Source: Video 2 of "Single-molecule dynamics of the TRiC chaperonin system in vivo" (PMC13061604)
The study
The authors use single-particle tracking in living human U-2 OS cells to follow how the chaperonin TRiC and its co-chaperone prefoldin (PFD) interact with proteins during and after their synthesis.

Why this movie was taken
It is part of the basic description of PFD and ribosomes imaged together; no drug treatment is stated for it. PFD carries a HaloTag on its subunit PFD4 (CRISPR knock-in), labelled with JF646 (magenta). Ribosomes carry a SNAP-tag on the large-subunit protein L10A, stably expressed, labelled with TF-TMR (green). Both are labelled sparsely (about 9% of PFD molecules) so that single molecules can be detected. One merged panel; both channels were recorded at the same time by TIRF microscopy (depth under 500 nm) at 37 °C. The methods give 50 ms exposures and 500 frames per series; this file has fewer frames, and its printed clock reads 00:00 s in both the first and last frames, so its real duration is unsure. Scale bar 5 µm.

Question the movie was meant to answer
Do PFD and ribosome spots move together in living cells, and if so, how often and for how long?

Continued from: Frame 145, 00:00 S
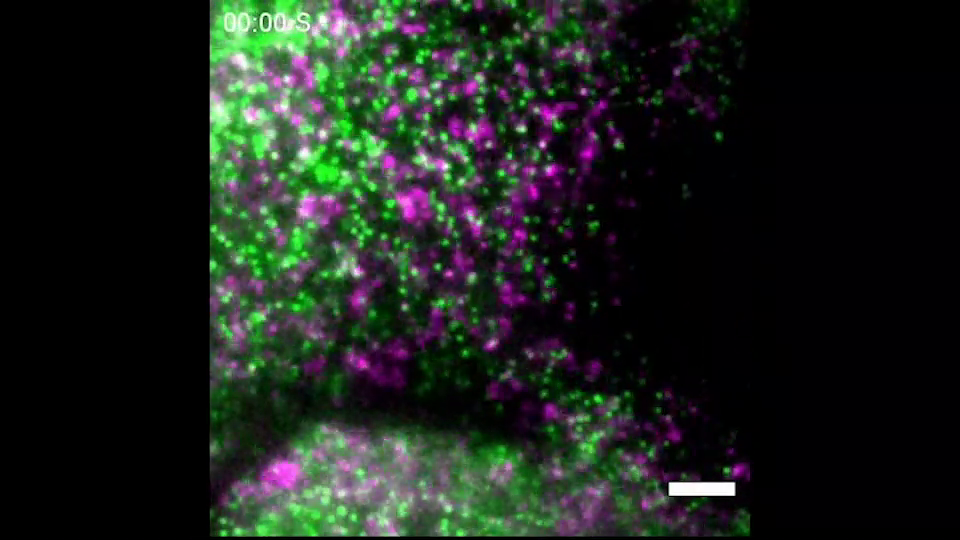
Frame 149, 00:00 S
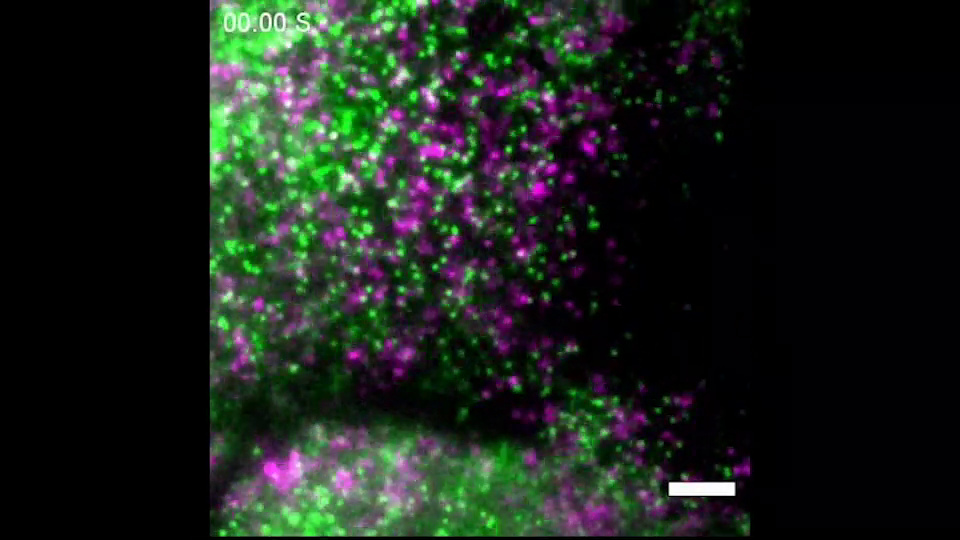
TRiC and a ribosome now give the clearest candidate pair of this cell. In the interior, at the second step, one compact spot appears carrying both signals at nearly equal strength, where neither stood out before, and it holds its place for the remaining images, about 0.1 s. Arriving in a single step is what a pre-formed complex entering the evanescent field or coming to rest would do, and it is harder to explain by TRiC drifting past an anchored ribosome, though a particle carrying both dyes would look alike.

Elsewhere TRiC empties the compact interior patch that it had just built up. The patch stretches, splits into separate spots and leaves only weaker remnants, which favours several mobile complexes crowding briefly. By contrast, TRiC along the neighbouring cell's margin stays concentrated in nearly the same place while its outline changes, so a pocket there remains plausible.

A bright ribosome cluster deep in the cell holds together at first, then loosens into smaller spots and short tracts, and TRiC does not gather or leave with it. Near the neighbouring cell, a TRiC spot stays nearly still without a clear ribosome partner; its ribosome may be unlabelled. No pair clearly travels together.

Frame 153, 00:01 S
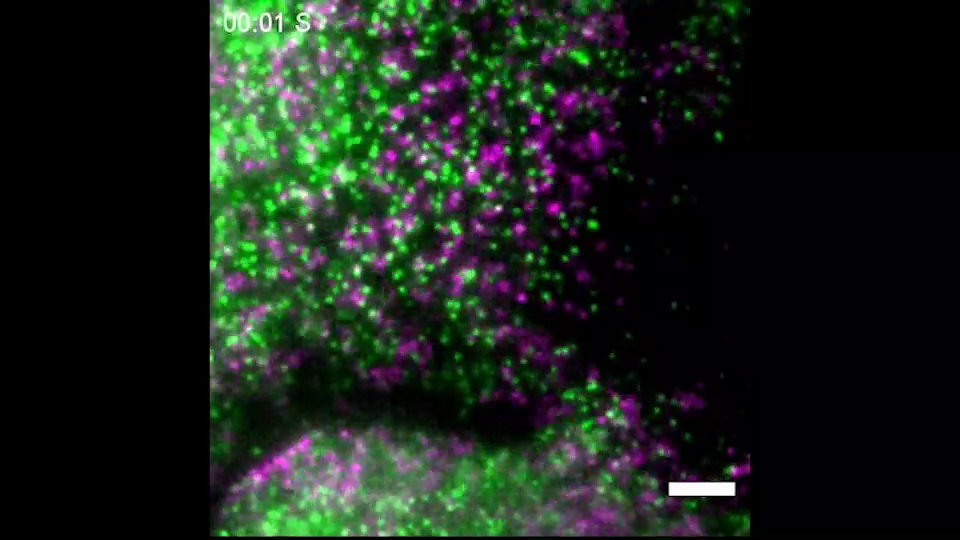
TRiC along the neighbouring cell's margin now spreads lengthwise rather than dispersing. In about 0.15 s the compact patch stretches and becomes a thin band following the cell edge. Several mobile TRiC complexes exchanging within a narrow strip of cytoplasm would fit, perhaps one with few ribosomes. That extends the pocket idea, although single molecules cannot be traced through it.

In the cell interior, the TRiC–ribosome spot that arrived as one stays in place and slightly brightens in both signals, bringing its co-presence to about 0.3 s. Free TRiC should not stay that long in so small a spot, so a held complex is plausible, but it has not travelled. Nearby, a strong TRiC patch shrinks to a spot and then weakens, and a second one breaks up, without a matching ribosome change. A small ribosome cluster in the mid-cytoplasm holds its position while TRiC gathers beside it; partial overlap remains at the end, over only about two frames, and crowding is equally plausible.

A pale overlap at the border of the densest ribosomes recurs throughout but keeps changing shape, so chance overlap is likely. Two peripheral ribosomes stay fixed without obvious TRiC, and no pair clearly travels together.

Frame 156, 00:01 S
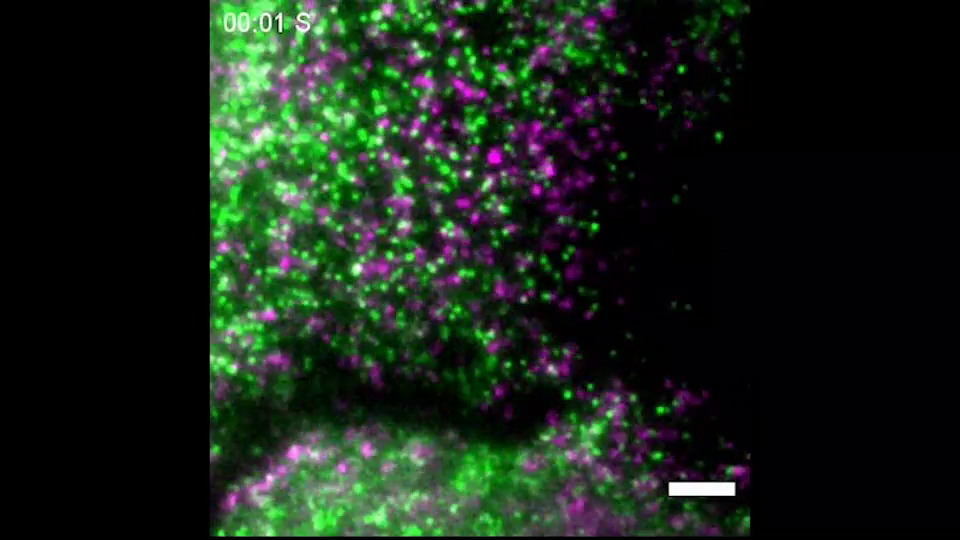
TRiC keeps one lasting ribosome candidate in the cell interior and gains another. The spot that arrived with both signals stays in nearly the same place, now for about 0.4 s, while a TRiC patch passes over it and neighbouring ribosomes close in. Nearer the neighbouring cell, outside the densest cytoplasm, a TRiC spot holds still and ribosome signal joins it at the second step, at about equal strength for the last two images. Here the chaperone was present first, so a ribosome arriving at or lighting up beside a slow TRiC fits better than TRiC being recruited to a waiting ribosome. Neither spot travels.

Farther in, a fixed ribosome looks partly overlapped throughout, most strongly at the end as TRiC gathers beside it, which passing TRiC could explain. At the border of the densest ribosomes, a small ribosome cluster stays while its TRiC overlap fades, again supporting passing TRiC. A compact TRiC spot nearer the free edge brightens and holds still for the last two frames without a clear ribosome, so it may be slowed elsewhere or on an unlabelled one.

Along the neighbouring cell's margin, the TRiC band broadens, gathers and ends as a row of spots, as expected if molecules exchange within that strip.

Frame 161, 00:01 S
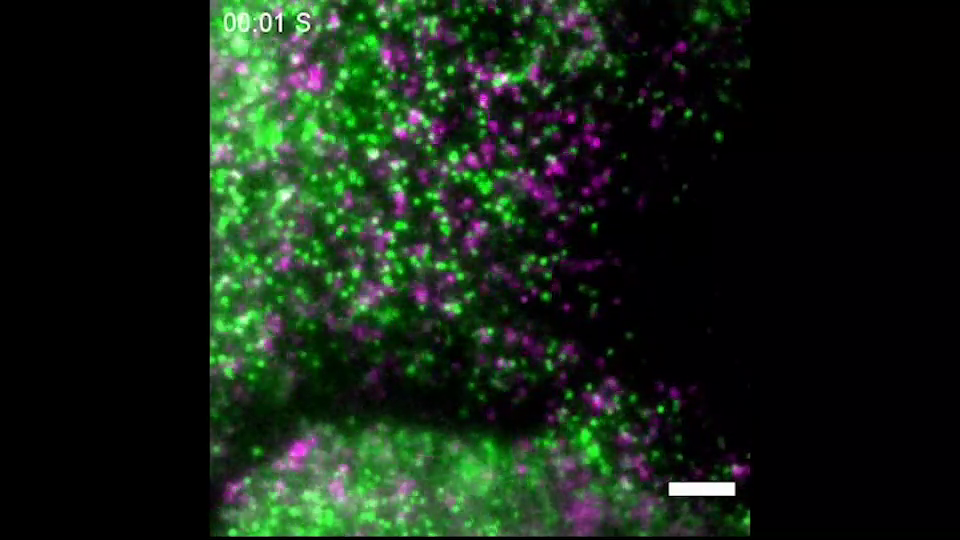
TRiC now shows both holds and rapid exchange over about 0.2 s. The interior spot that arrived with both signals remains throughout, about 0.6 s in all, although its TRiC share is lower than at first and neighbouring ribosomes crowd it. The newer candidate nearer the neighbouring cell separates: ribosome signal weakens step by step while TRiC stays until late, so their clear overlap lasted about 0.2 s. Departure of the ribosome and bleaching of its dye would look the same.

Deep in the cell, one TRiC spot stays in nearly the same place at every step, brightening and then dimming, without a clear ribosome. It may be held on an unlabelled ribosome or another partner, though stuck dye would look alike. By contrast, the compact spot nearer the free edge, which I had suggested was slowed, loosens within a step and is gone by the end, so any hold was brief.

TRiC also gathers into a patch beside the densest ribosomes, while along the neighbouring cell's margin the row of spots condenses into one, again favouring exchange within that strip. No pair clearly travels together.

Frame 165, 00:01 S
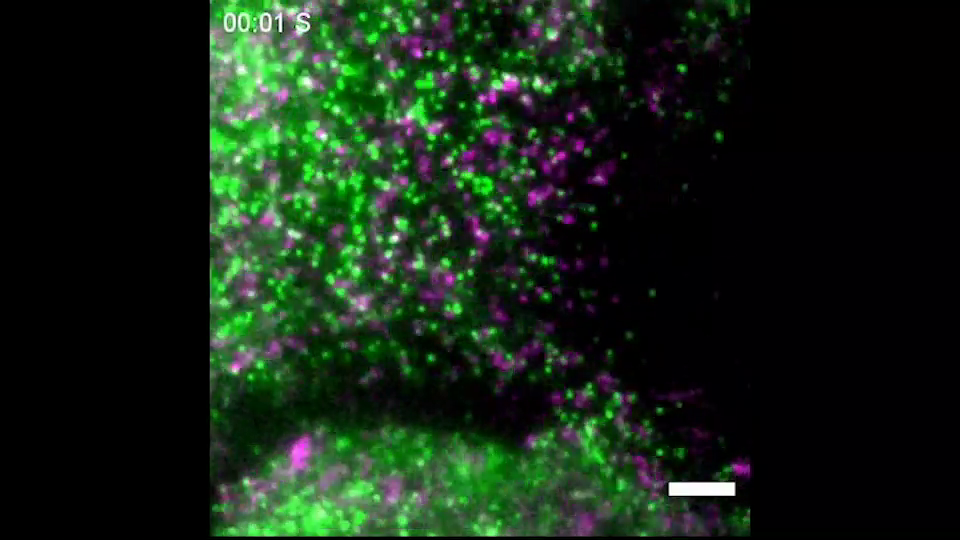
TRiC empties the patch it had gathered beside the densest ribosomes, but a spot carrying both signals remains where it was. Over about 0.15 s (one image is repeated), the patch breaks up, the double-signal spot becomes brightest at the second step, and its TRiC share is weaker by the end. One TRiC staying on a ribosome while its neighbours diffuse away would fit, for about 0.1 s, but residual TRiC haze over a fixed ribosome is as plausible. The earlier interior pair is the stronger case: it still carries both signals in place, now for about 0.8 s.

Nearer the mid-cytoplasm the order is reversed: TRiC stays roughly in place while a ribosome patch appears beside it in the last two images. They abut more than overlap, so they may simply be passing.

A ribosome cluster toward the free edge holds its position without matching TRiC, probably several anchored ribosomes or a polysome. Along the neighbouring cell's margin, TRiC spreads into an arc and re-condenses. TRiC signal in this field has fallen to about half since the sequence began while ribosome signal has not, so JF646 bleaching is shortening every apparent visit. No pair clearly travels together.

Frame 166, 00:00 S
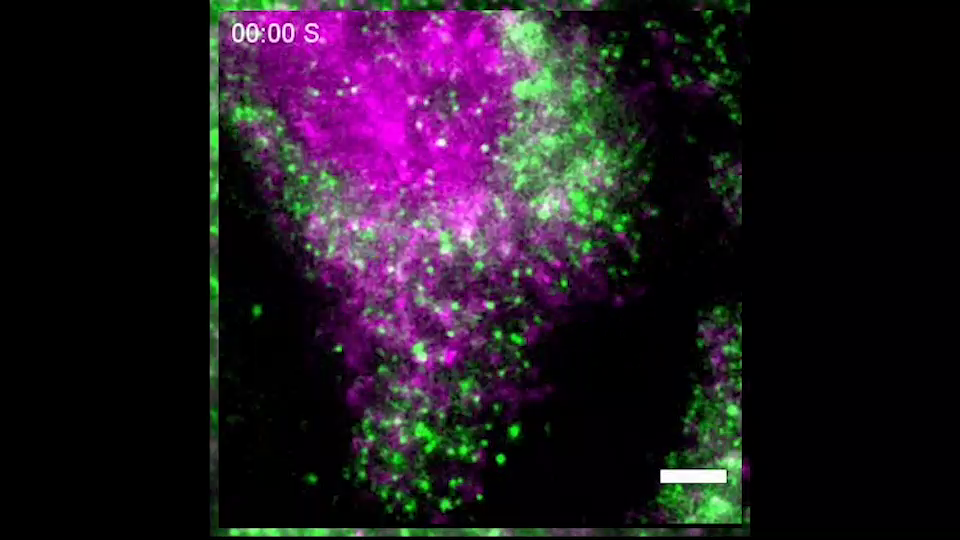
Prefoldin (PFD) returns in place of TRiC because the movie cuts back to the first cell. The clock returns to zero, and the PFD-rich, ribosome-poor centre with its nucleolus-like patch, the tapering extension and the ribosome-channel spot outside the cell all reappear, with a rim of the TRiC footage still showing around them. The opening images are being replayed in the same order, so spots in familiar places are not evidence of longer binding. This return is why the first and last clocks both read zero.

The cut leaves the second cell's interior TRiC–ribosome pair at about 0.8 s, with its fate unseen here.

Returning to this cell underlines a contrast between two chaperones, not two PFD cells. PFD forms a strong haze over the probable nucleus, which would hide single visits, while TRiC in the other cell looked patchier, as its larger size might predict. Both exchange quickly, with candidate ribosome visits up to about 1.8 s for PFD and at least 0.8 s for TRiC, but I saw no pair clearly travel together, so binding remains unproven by eye.

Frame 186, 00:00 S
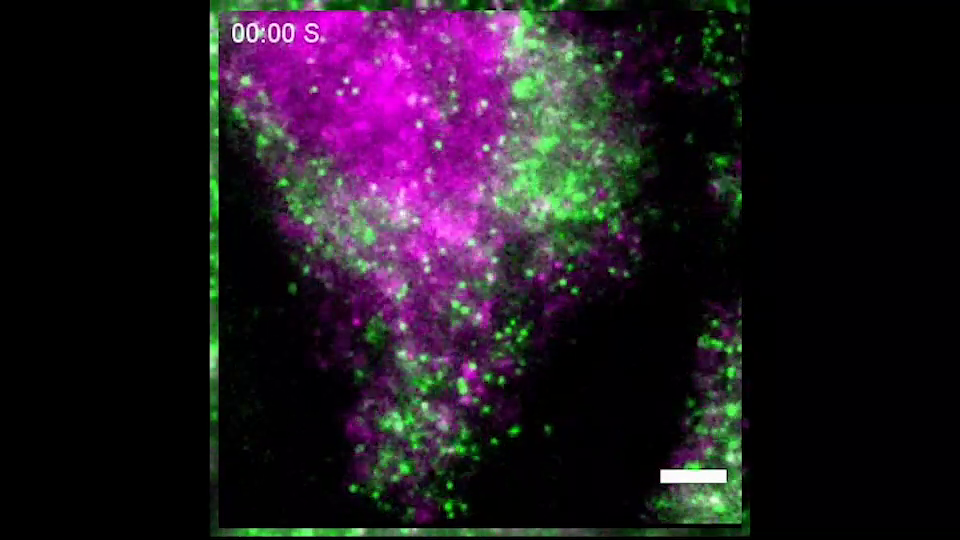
Prefoldin (PFD) and ribosomes keep the same contrast in this replayed stretch of about 0.8 s. A ribosome in the mid-extension stays almost in place while PFD beside it changes, and midway a second ribosome spot joins it to make a doublet. PFD overlap there is brief and partial, so this looks more like an anchored ribosome or polysome being passed by PFD than a lasting visit.

Just below it, PFD recurs at nearly one place, first as a bright spot and later smaller with some ribosome signal. A short capture is possible, but it doesn't travel. The PFD patch at the border of the centre loosens and re-forms, fitting transient crowding.

The ribosome-channel spot outside the cell, which I called fixed, dims to about half after the first 0.2 s but stays in place, and another vanishes for about 0.3 s and briefly returns at the same place. Stuck dye that bleaches or blinks would do this, so losing one signal need not mean release. Several spots over the centre stay fixed; no pair clearly co-travels.

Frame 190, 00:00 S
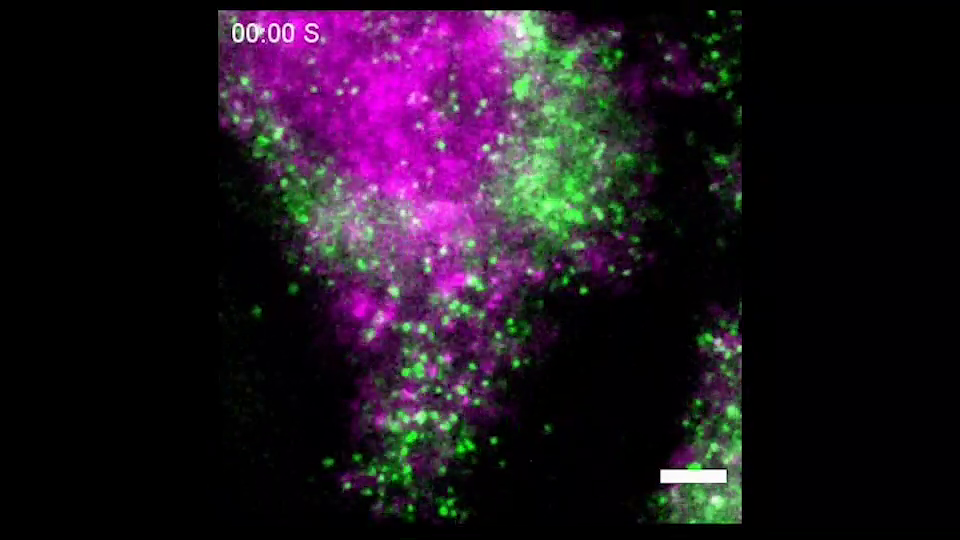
Prefoldin (PFD) leaves one ribosome while gathering around others, over about 0.15 s (one image is repeated). In the mid-extension, the PFD patch I raised as a possible short capture is gone from its ribosome at the first step, while that ribosome stays put; in the same step PFD overlaps the next ribosome, about 1 µm nearer the edge, and part of it remains there afterwards. The same PFD hopping between neighbours, or two unrelated passers-by, would both fit. A nearby ribosome doublet at the extension base also holds its place and spacing without stable PFD overlap, probably anchored ribosomes or a polysome.

At the left flank, PFD collects over the last two images into a bright patch, and ribosome spots beside it become more double-signal. Local crowding would produce this without binding.

Just below the centre, separate ribosome spots become a streak for one image, then a compact group next to a PFD patch. A ribosome moving during the exposure, or neighbours merging, would fit; PFD does not follow the streak, so it isn't co-travel.

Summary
Prefoldin (PFD) is known from other work to hold unfolded chains, some still on the ribosome, and deliver them to TRiC. A PFD spot travelling with a ribosome would therefore report engagement with a nascent chain. In the first cell (clock 0–5 s), PFD formed a lasting haze over a ribosome-poor centre, probably the nucleus, while patches in the extension came and went. Ribosomes crowded the flanks and rearranged in the extension, though several over the centre stayed fixed until they vanished abruptly. The dense ribosome patch lost about a third of its signal by 4–5 s, probably mainly through bleaching. Two nearly stationary double-signal spots lasted about 1.8 s (clock 1–3 s) and 1.7 s (3–5 s), and a third about 0.95 s (3–4 s). The middle sequence (restarted clock 0–1 s) is not PFD: it is the study's TRiC–ribosome footage. TRiC patches formed and dispersed within 0.1–0.2 s, and candidate visits lasted about 0.2 to at least 0.8 s. The movie then replayed the first cell's opening.

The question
Partly at best. Nearly every ribosome spot shows about 0.4 of its brightness in the chaperone channel, even outside the cell, so pale colour alone means little. With that subtracted, coincidences lasting four images or more were still commoner than when the channels were shifted in time or place: 57 against 5–23 for PFD, and 26 against 3–9 for TRiC. Imperfect subtraction may inflate this. I saw no pair clearly travel together. In the best PFD case, PFD sat still about 0.3 s before the ribosome appeared and was lost in one step while the ribosome stayed; release and bleaching look the same. One spot in the dense flank kept both signals in place for nearly the whole 5 s, as a stuck particle would. Frequency cannot be judged: with about 9% of each partner labelled, under independent labelling only about 1% of real pairs would show both. Dwell times are limited by bleaching and cuts.

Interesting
First, PFD persists over the first cell's ribosome-poor centre (clock 0–5 s and replay). A patch about 3 µm wide there has less PFD and more ribosome-channel signal, as a nucleolus would, so nuclear PFD is the likeliest reading; canonical subunits are known in human nuclei (PMC4118604). A DNA stain, a nucleolar marker and confocal sections would settle it.

Second, several ribosome-channel spots over that centre barely move and then vanish abruptly, while the brightest lasts to the end. They could be L10A in immature nuclear subunits, ribosomes beneath the nucleus, or single dyes on the glass. My confidence is low, because spots outside the cell are equally still. ER and nuclear markers, puromycin and dye-treated cells lacking SNAP-tag would separate these.

Third, one TRiC–ribosome pair appeared in a single step with both signals (TRiC sequence, clock 0–1 s) and held for at least 0.8 s. In the study's longer copy of that footage TRiC is lost after about 1.1 s while the ribosome stays. Arrival as a unit argues against TRiC passing an anchored ribosome, but a double-labelled particle is possible. Puromycin, which releases nascent chains, should abolish such pairs if they are co-translational.

